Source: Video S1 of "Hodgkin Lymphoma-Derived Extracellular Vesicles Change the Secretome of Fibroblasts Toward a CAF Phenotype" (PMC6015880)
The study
The authors collect EVs from the culture medium of the human Hodgkin lymphoma (HL) cell line KM-H2 by ultracentrifugation, add them to human primary fibroblasts (HDFn), and test whether the fibroblasts' behaviour and state are affected.

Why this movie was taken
It is the EV-treated condition of a scratch assay; a companion movie (Video S2) shows fibroblasts without HL EVs. HDFn cells were seeded in a 24-well plate, the cell layer was scratched, and HL EVs (100 µg/ml, about 1 × 10^9 EVs/ml) were added. Single panel, greyscale transmitted light, no fluorescent marker; the EVs are not labelled here. The methods give one image every 15 min for 24 h, which fits the 96 frames. No clock or scale bar is printed; the diamond symbol at top left is an overlay, not part of the sample. The treatment is known from the caption and file order, not from a label in the frames.

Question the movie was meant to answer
How do fibroblasts at and behind the scratch edges behave over a day in the presence of HL EVs, and does the width of the scratch change?

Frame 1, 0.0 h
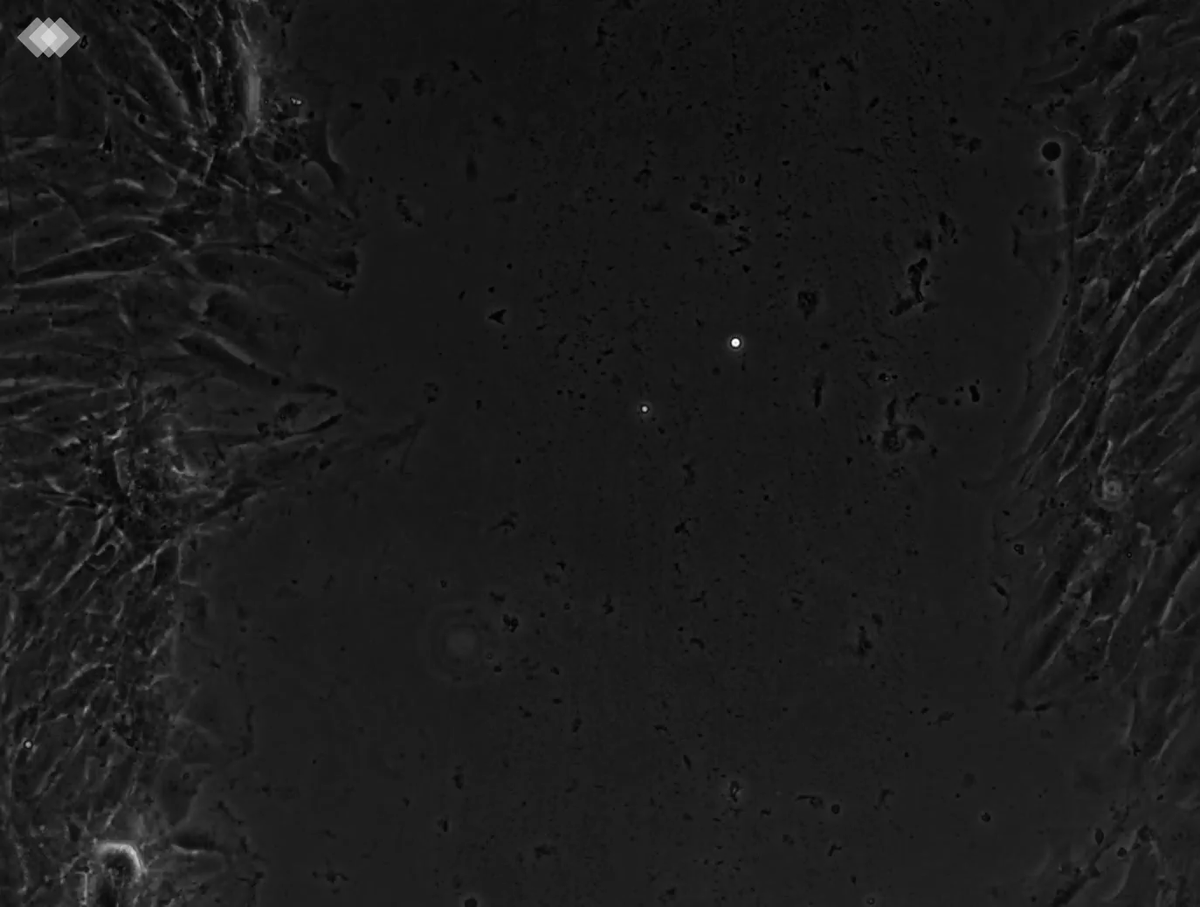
Human dermal fibroblasts grow as spindle-shaped cells in a dense, aligned layer, held to the dish by integrin adhesions and to one another by only loose contacts. Scratching the layer removes neighbours on one side, which releases contact inhibition. In other fibroblast cultures, edge cells then polarise: Rac- and Arp2/3-driven actin pushes a flat lamellipodium onto the free surface, new adhesions grip it, and myosin II pulls the rear along, with cells often moving individually rather than as a sheet. Here the cells also receive vesicles from Hodgkin lymphoma cells, too small to resolve, which could carry signals that alter this migration. Proliferation could also help fill the gap, and only comparison with the untreated movie can isolate an EV effect.

At the start, the wound is open: two crowded fibroblast layers face each other across a broad strip holding no spread cells, only scattered residue, probably left by scraping. One margin is uneven, with tapered cells reaching into the gap beside a straighter cut stretch fringed by thin, flat cytoplasm. At the opposite margin, cells lie mostly oblique to the wound. The projecting cells may already be spreading, or may simply have survived an uneven scratch; one frame cannot tell.

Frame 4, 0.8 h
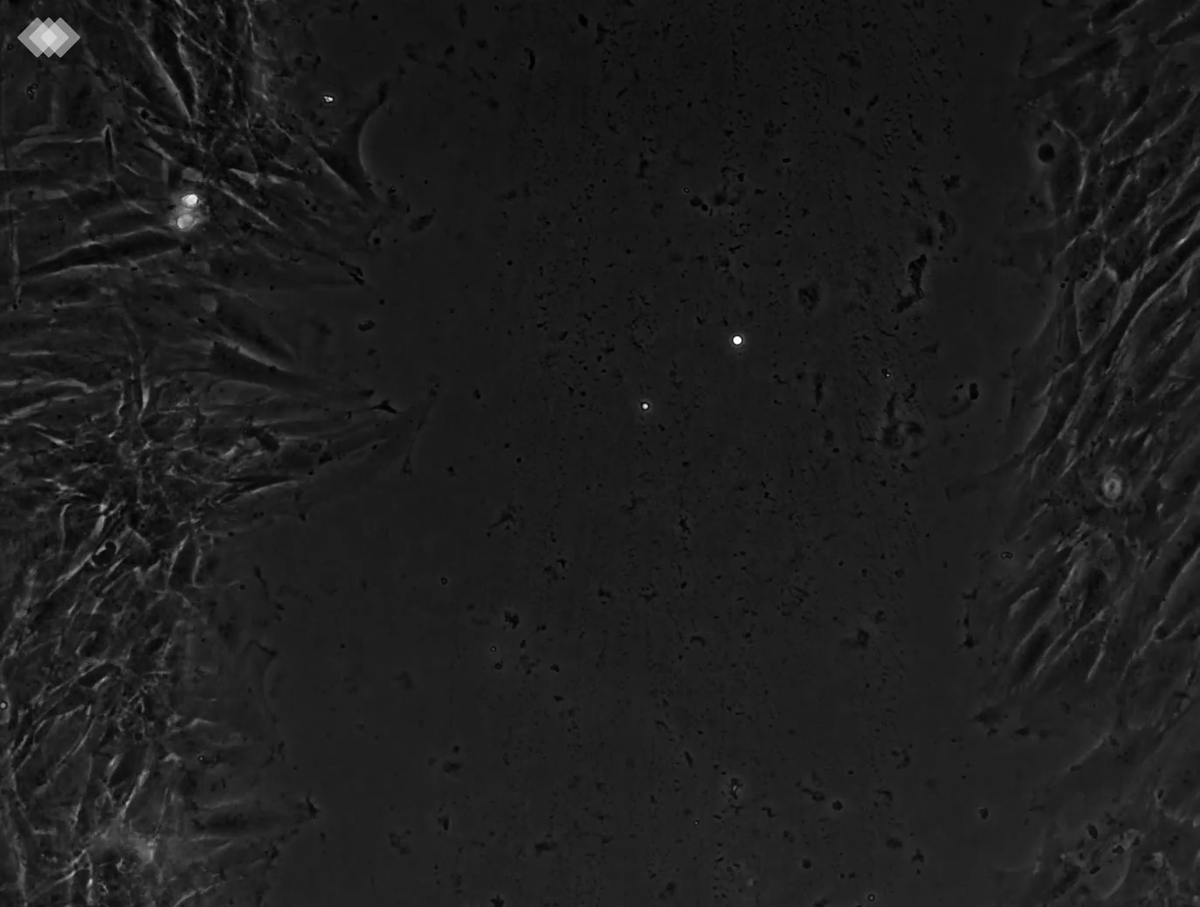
The edge fibroblasts have begun spreading onto the bare surface within 45 minutes, fast enough to rely on actin and adhesion machinery they already had. On the uneven side, tapered cells push their tips farther out, and thin cytoplasm fringing the straighter stretch also advances; the opposite margin gains less, mainly in its lower half. Stationary residue mid-gap rules out drift, so the projecting cells are actively extending, whatever their starting shape. One edge cell holds a smooth concave front between pointed corners, probably an actin arc under tension between adhesion sites. Thick, phase-bright ridges beside the cut fade, as if scraped, bunched cells are flattening back down.

Behind this edge, a fibroblast rounds up by 0.5 h and becomes two bright bodies by 0.8 h. This is probably mitosis, already committed before scratching, although apoptotic fragmentation is possible until the pair respreads. Nothing yet separates an EV effect from the ordinary wound response.

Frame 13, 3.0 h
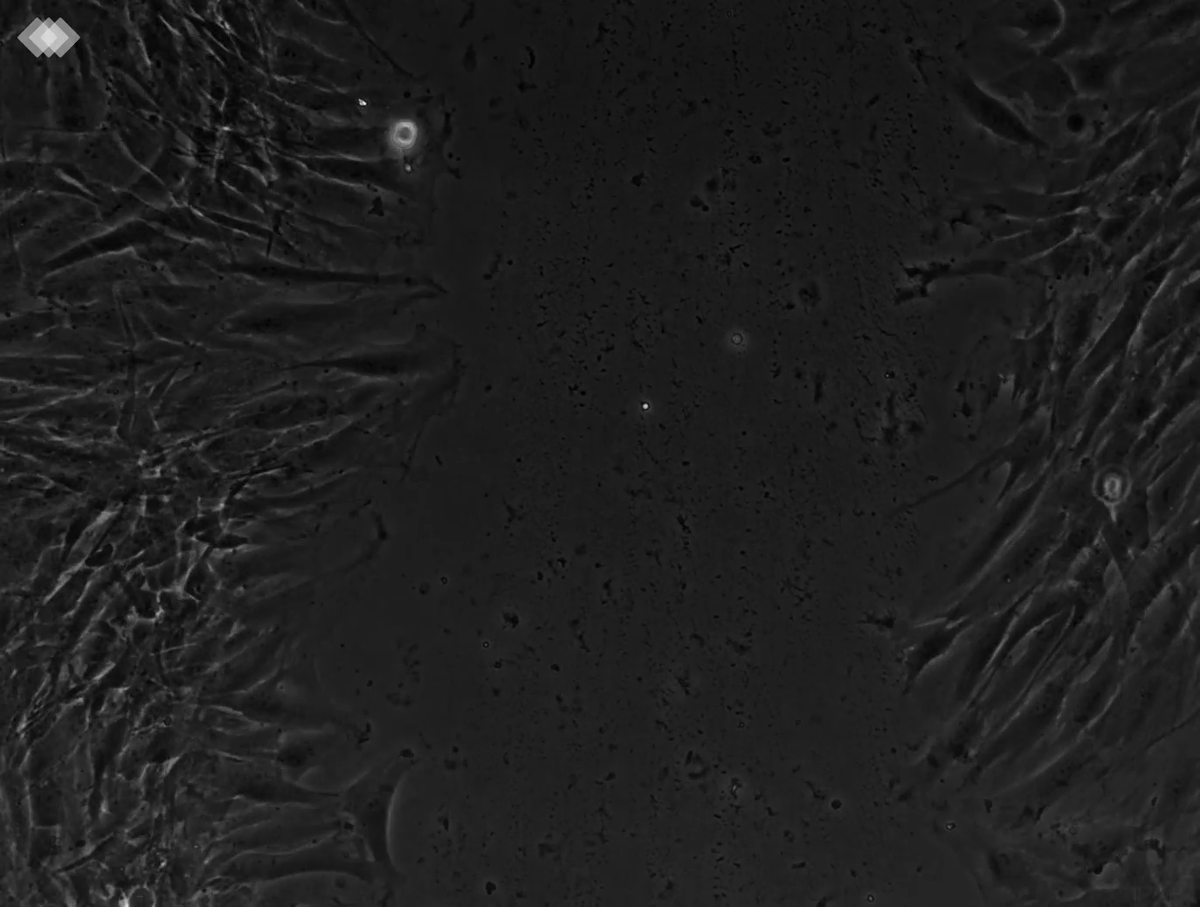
Both wound margins are now migrating, and the gap is clearly narrower. The margin that lagged earlier has caught up, with oblique fibroblasts pushing tapered processes into the space. One process reaches residue on the wound bed, and the cell may be gripping or gathering it. On the facing side, many cells are aligned across the wound, and cell bodies follow their tips, so this is translocation as well as spreading: traction at front adhesions probably pulls the rear forward. A new concave front near the lower end suggests another tensed actin arc.

The earlier bright pair flattens by 1.0 h and merges with its neighbours by 1.5 h, favouring mitosis over apoptosis. The first concave-fronted cell stretches into a thin spindle along the margin, then rounds up between 2.5 and 3.0 h. It may be entering mitosis, or losing adhesion; two daughters would decide. Closure this early owes mainly to motility, and any EV contribution remains unresolved.

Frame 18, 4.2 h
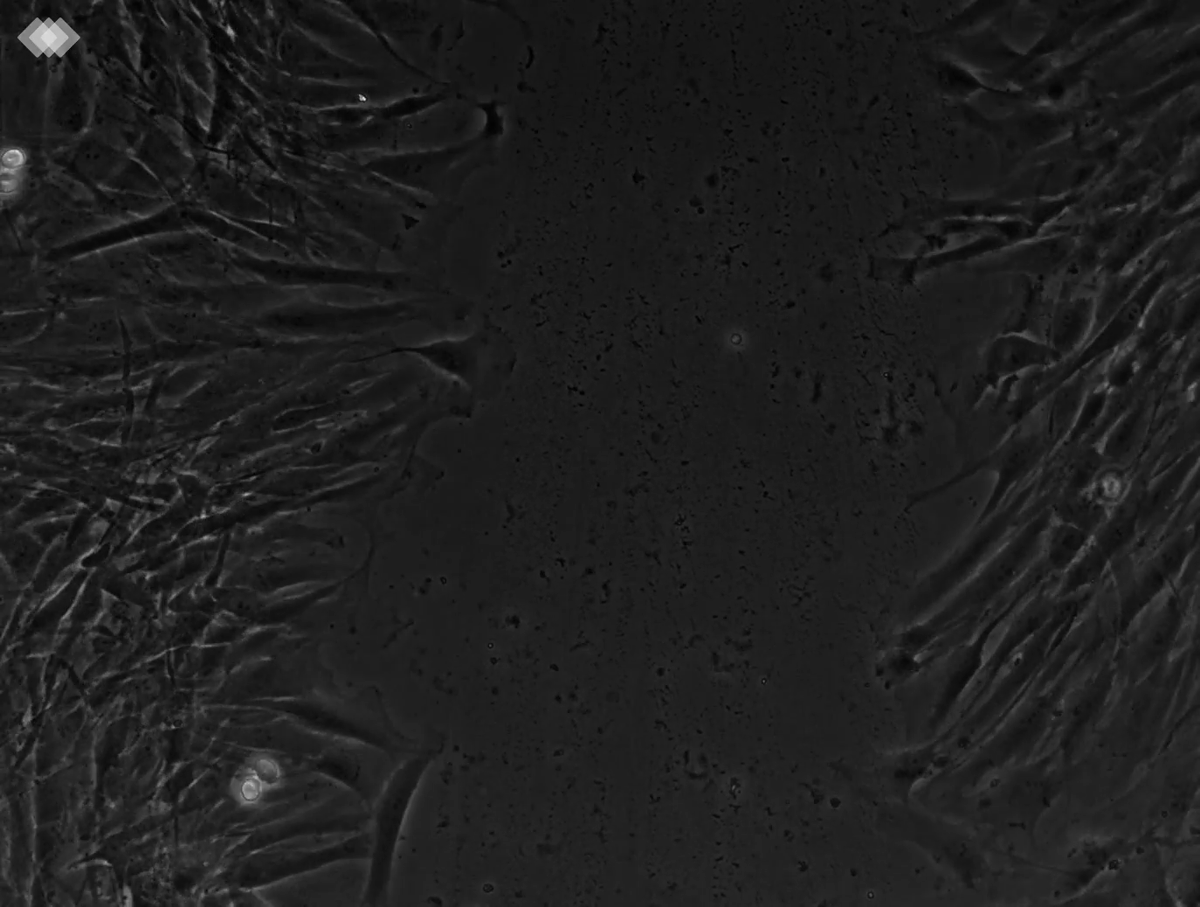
The HL EV-treated fibroblasts are dividing as well as migrating, both at the margins and behind them. The rounded edge cell from the last note splits into two bright bodies by 3.2 h and respreads by 3.8 h, which settles it as mitosis rather than lost adhesion. At least four more cells follow: one at the opposite edge rounds by 3.2 h and is paired by 3.5 h, and three farther back, two behind the uneven margin and one among the facing cells, become pairs by 4.0-4.2 h. One bright body behind the facing margin has stayed round and undivided since the start, so it may be a dead or loosely attached cell. Because DNA replication and G2 usually take many hours, the dividing cells were probably committed before scratching and EV addition, although EVs could still affect mitotic timing.

Both fronts advance modestly. One leader shows clear front-rear polarity, with a broad lamellipodium ahead of a thin tail, probably retracted by myosin II. The lower concave-fronted cell lengthens into a spindle along the wound while its edge moves outward, consistent with tension between end adhesions.

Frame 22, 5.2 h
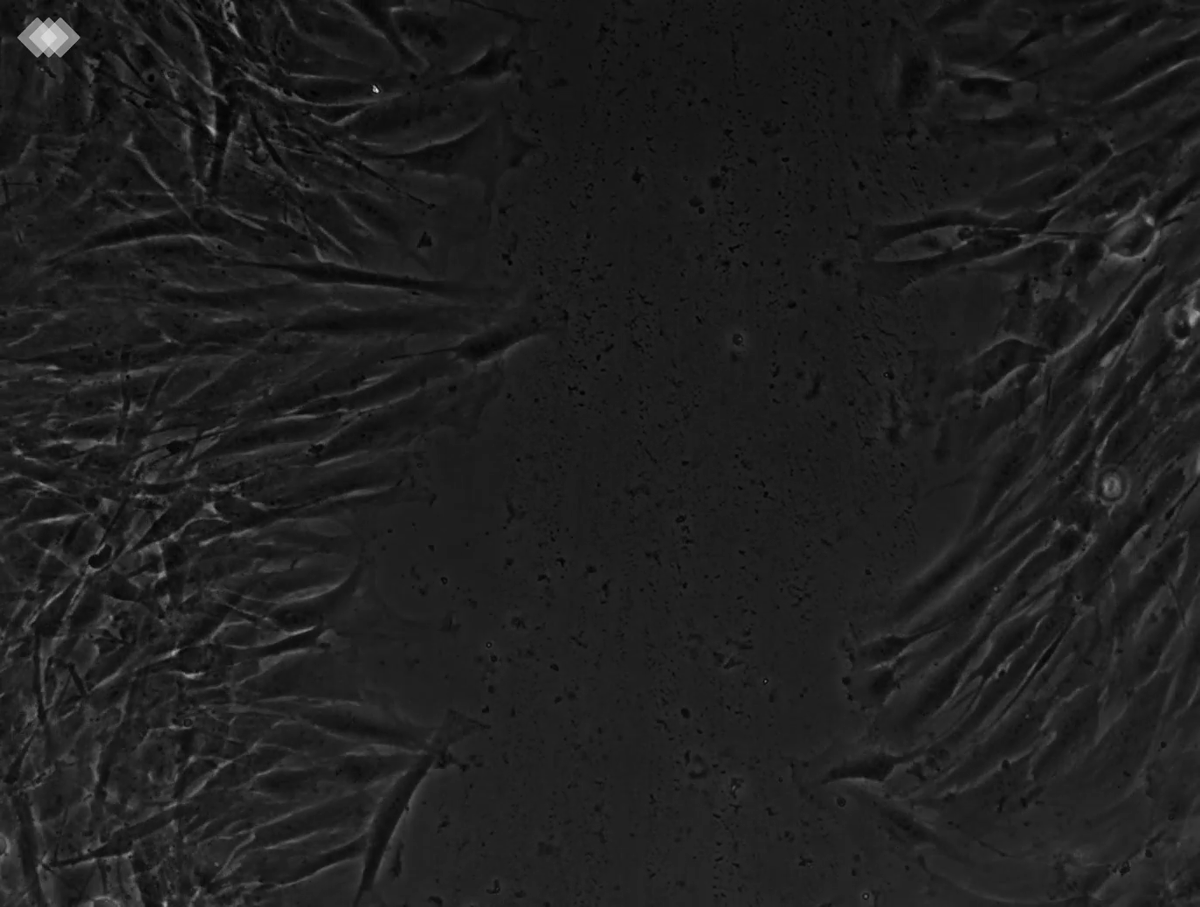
The fibroblast fronts keep advancing, but unevenly, because each edge cell extends and retracts protrusions largely on its own. The polarised leader replaces its broad lamellipodium with a narrow, tapered front by 5.0 h while its body moves forward, trailing a thin tail. Its actin growth has probably become focused at one tip, with new adhesions there supporting traction. Neighbouring spindle cells follow the same axis. On the facing margin, lower cells push pointed processes outward, whereas a long process higher up loses its outer part between 4.2 and 4.8 h and is only a short, faint strand at 5.2 h, perhaps because its adhesions were too weak to hold against contraction.

Behind the uneven margin, two bright daughter pairs flatten and blend into the layer within about 30 minutes, strengthening the case for mitosis. Among the facing cells, the persistent round body remains unchanged, fitting a dead or loosely attached cell. In the same layer, two other cells round up by 5.2 h, probably entering mitosis, although daughters are not yet visible. Active migration and division alone still do not reveal an EV effect.

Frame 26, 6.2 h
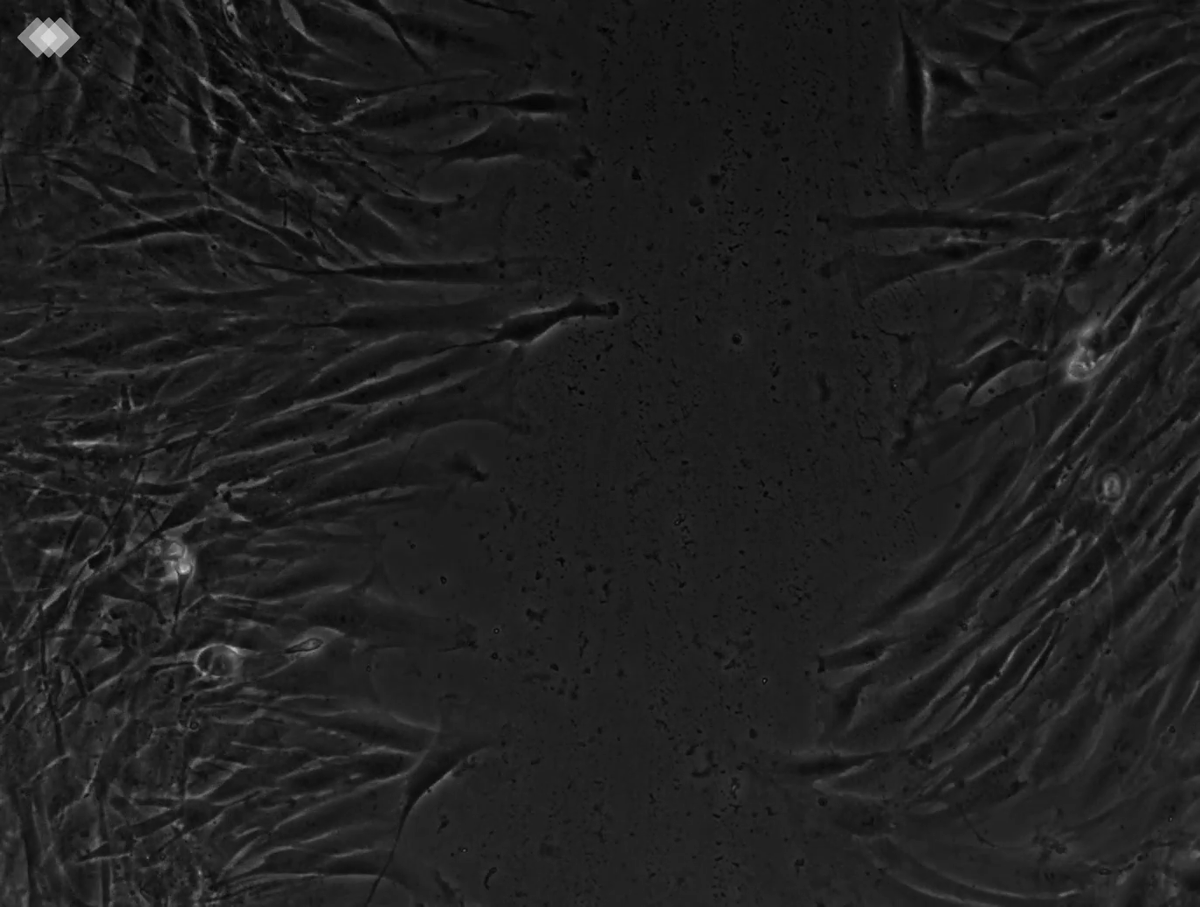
Migration continues while a new group of fibroblasts enters division. The polarised leader moves its body and tip farther onto the bare surface, so traction, not just protrusion, is carrying it forward. Cells above it advance too, and on the facing margin a slender upper process and a pointed lower one extend, narrowing the gap to about half its starting width. The lower concave-fronted cell now gathers its body toward the gap and leaves a long, thin tail, so it is migrating as well as stretched under tension between end adhesions.

Behind the uneven margin, a thin spindle cell rounds up between 5.8 and 6.0 h, keeping a strand at its rear. This probably reflects mitotic adhesion loss and cortical actomyosin contraction. Just ahead of it, where a dark spindle lay at 5.8 h, only a small bulb on a thin strand remains. The bulb may be a retained piece of the rounding cell's front process, or a separate neighbour that has thinned at the same time. A neighbour rounds by 6.0 h and looks lobed by 6.2 h, which could be division or blebbing. Across the wound, another cell rounds by 6.0 h and appears paired by 6.2 h, while the two rounded earlier have flattened, consistent with completed mitosis, although their daughters are not clearly resolved.

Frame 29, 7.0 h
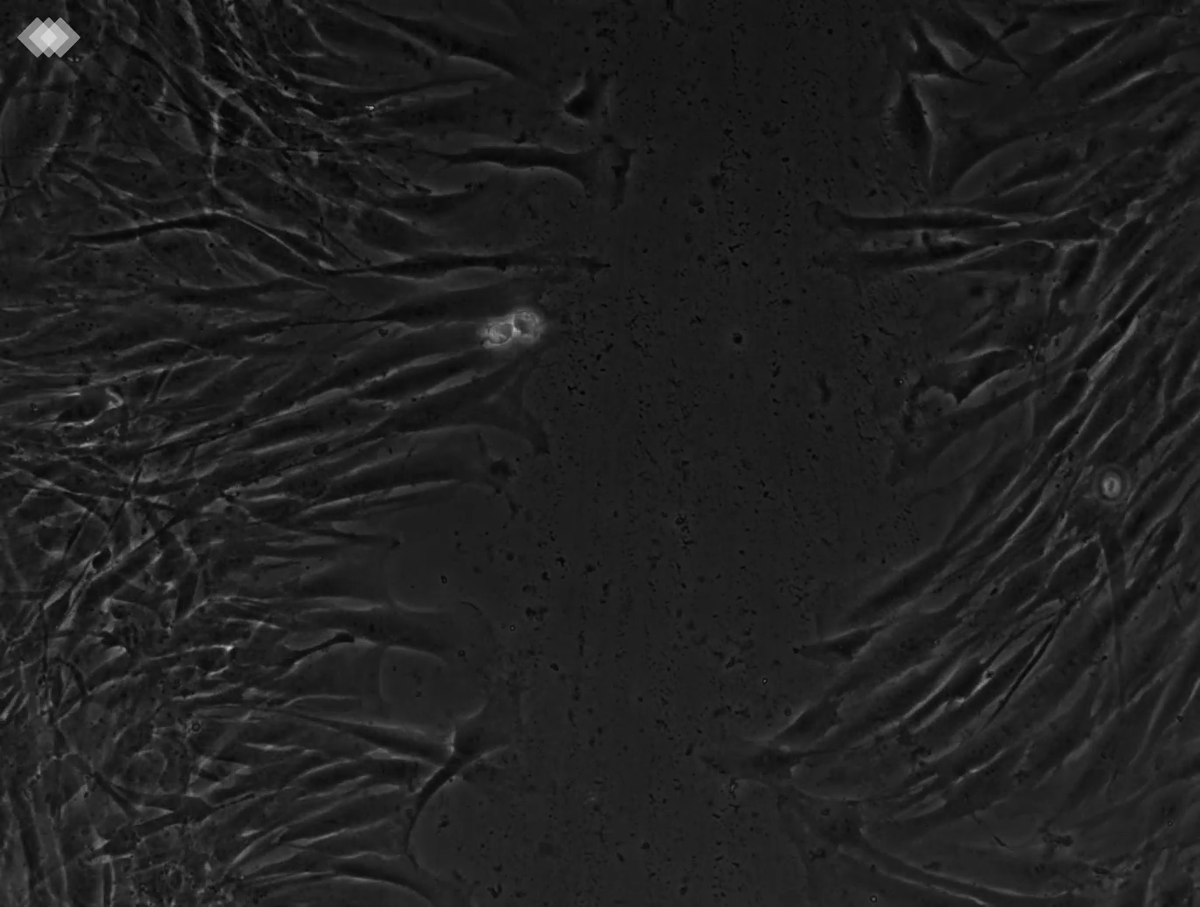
The polarised leader pauses its migration to divide. Its front process withdraws and its body brightens by 6.5 h, it becomes a sphere by 6.8 h, and two touching bodies appear by 7.0 h, lying roughly along its former migration axis. Mitotic entry probably dismantles most of its adhesions while cortical actomyosin rounds it up, so this part of the front briefly loses ground.

Behind it, the lobed neighbour flattens by 6.5 h, as does the paired cell across the wound, favouring division over death. The small bulb is already a spread, dark spindle by 6.5 h, while the cell behind it is still partly rounded and flattens only by 6.8 h. It is therefore more likely a neighbouring cell, or a process that kept its adhesions, than a daughter.

Other edge fibroblasts keep closing the gap. An upper cell draws in its long rear and becomes compact farther forward, probably after rear adhesions released. On the facing margin, a lower process extends clearly into the space, with its cell body following.

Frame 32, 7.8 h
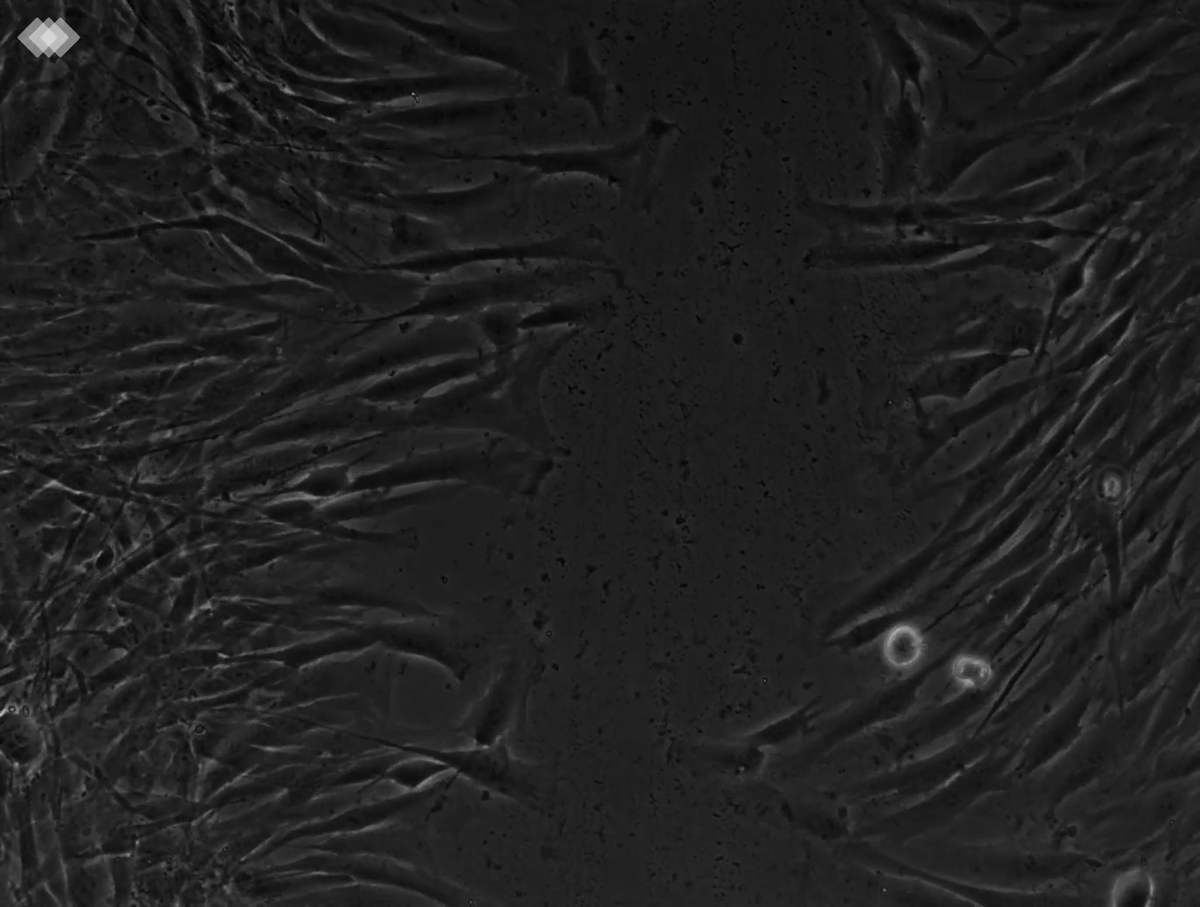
The leader's daughters re-adhere quickly, but division still costs this part of the front more than an hour of migration. They are flat and dark by 7.2 h, about 45 minutes after the parent began to round. By 7.8 h the forward daughter has become a tapered spindle pointing into the gap, yet its dark body is still short of where the parent's tip stood at 6.2 h, with only thin cytoplasm reaching that line, and the neighbour above has moved ahead of it. Its sibling spreads more compactly behind. This confirms mitosis, and the unequal recovery probably reflects access to free surface.

The lower concave-fronted cell loses its long tail between 7.2 and 7.5 h. Such abrupt loss suggests rear adhesions finally gave way to myosin II tension. Higher on that margin, an edge cell pushes a dark tip farther out, and two parallel processes on the facing side also extend, so the gap narrows there.

Lower on the facing margin, two fibroblasts round up by 7.5 h and a nearby pointed tip withdraws slightly. One is a clean sphere at 7.8 h, probably in mitosis; the other is lobed, so division or blebbing remains possible. A third rounds up farther back.

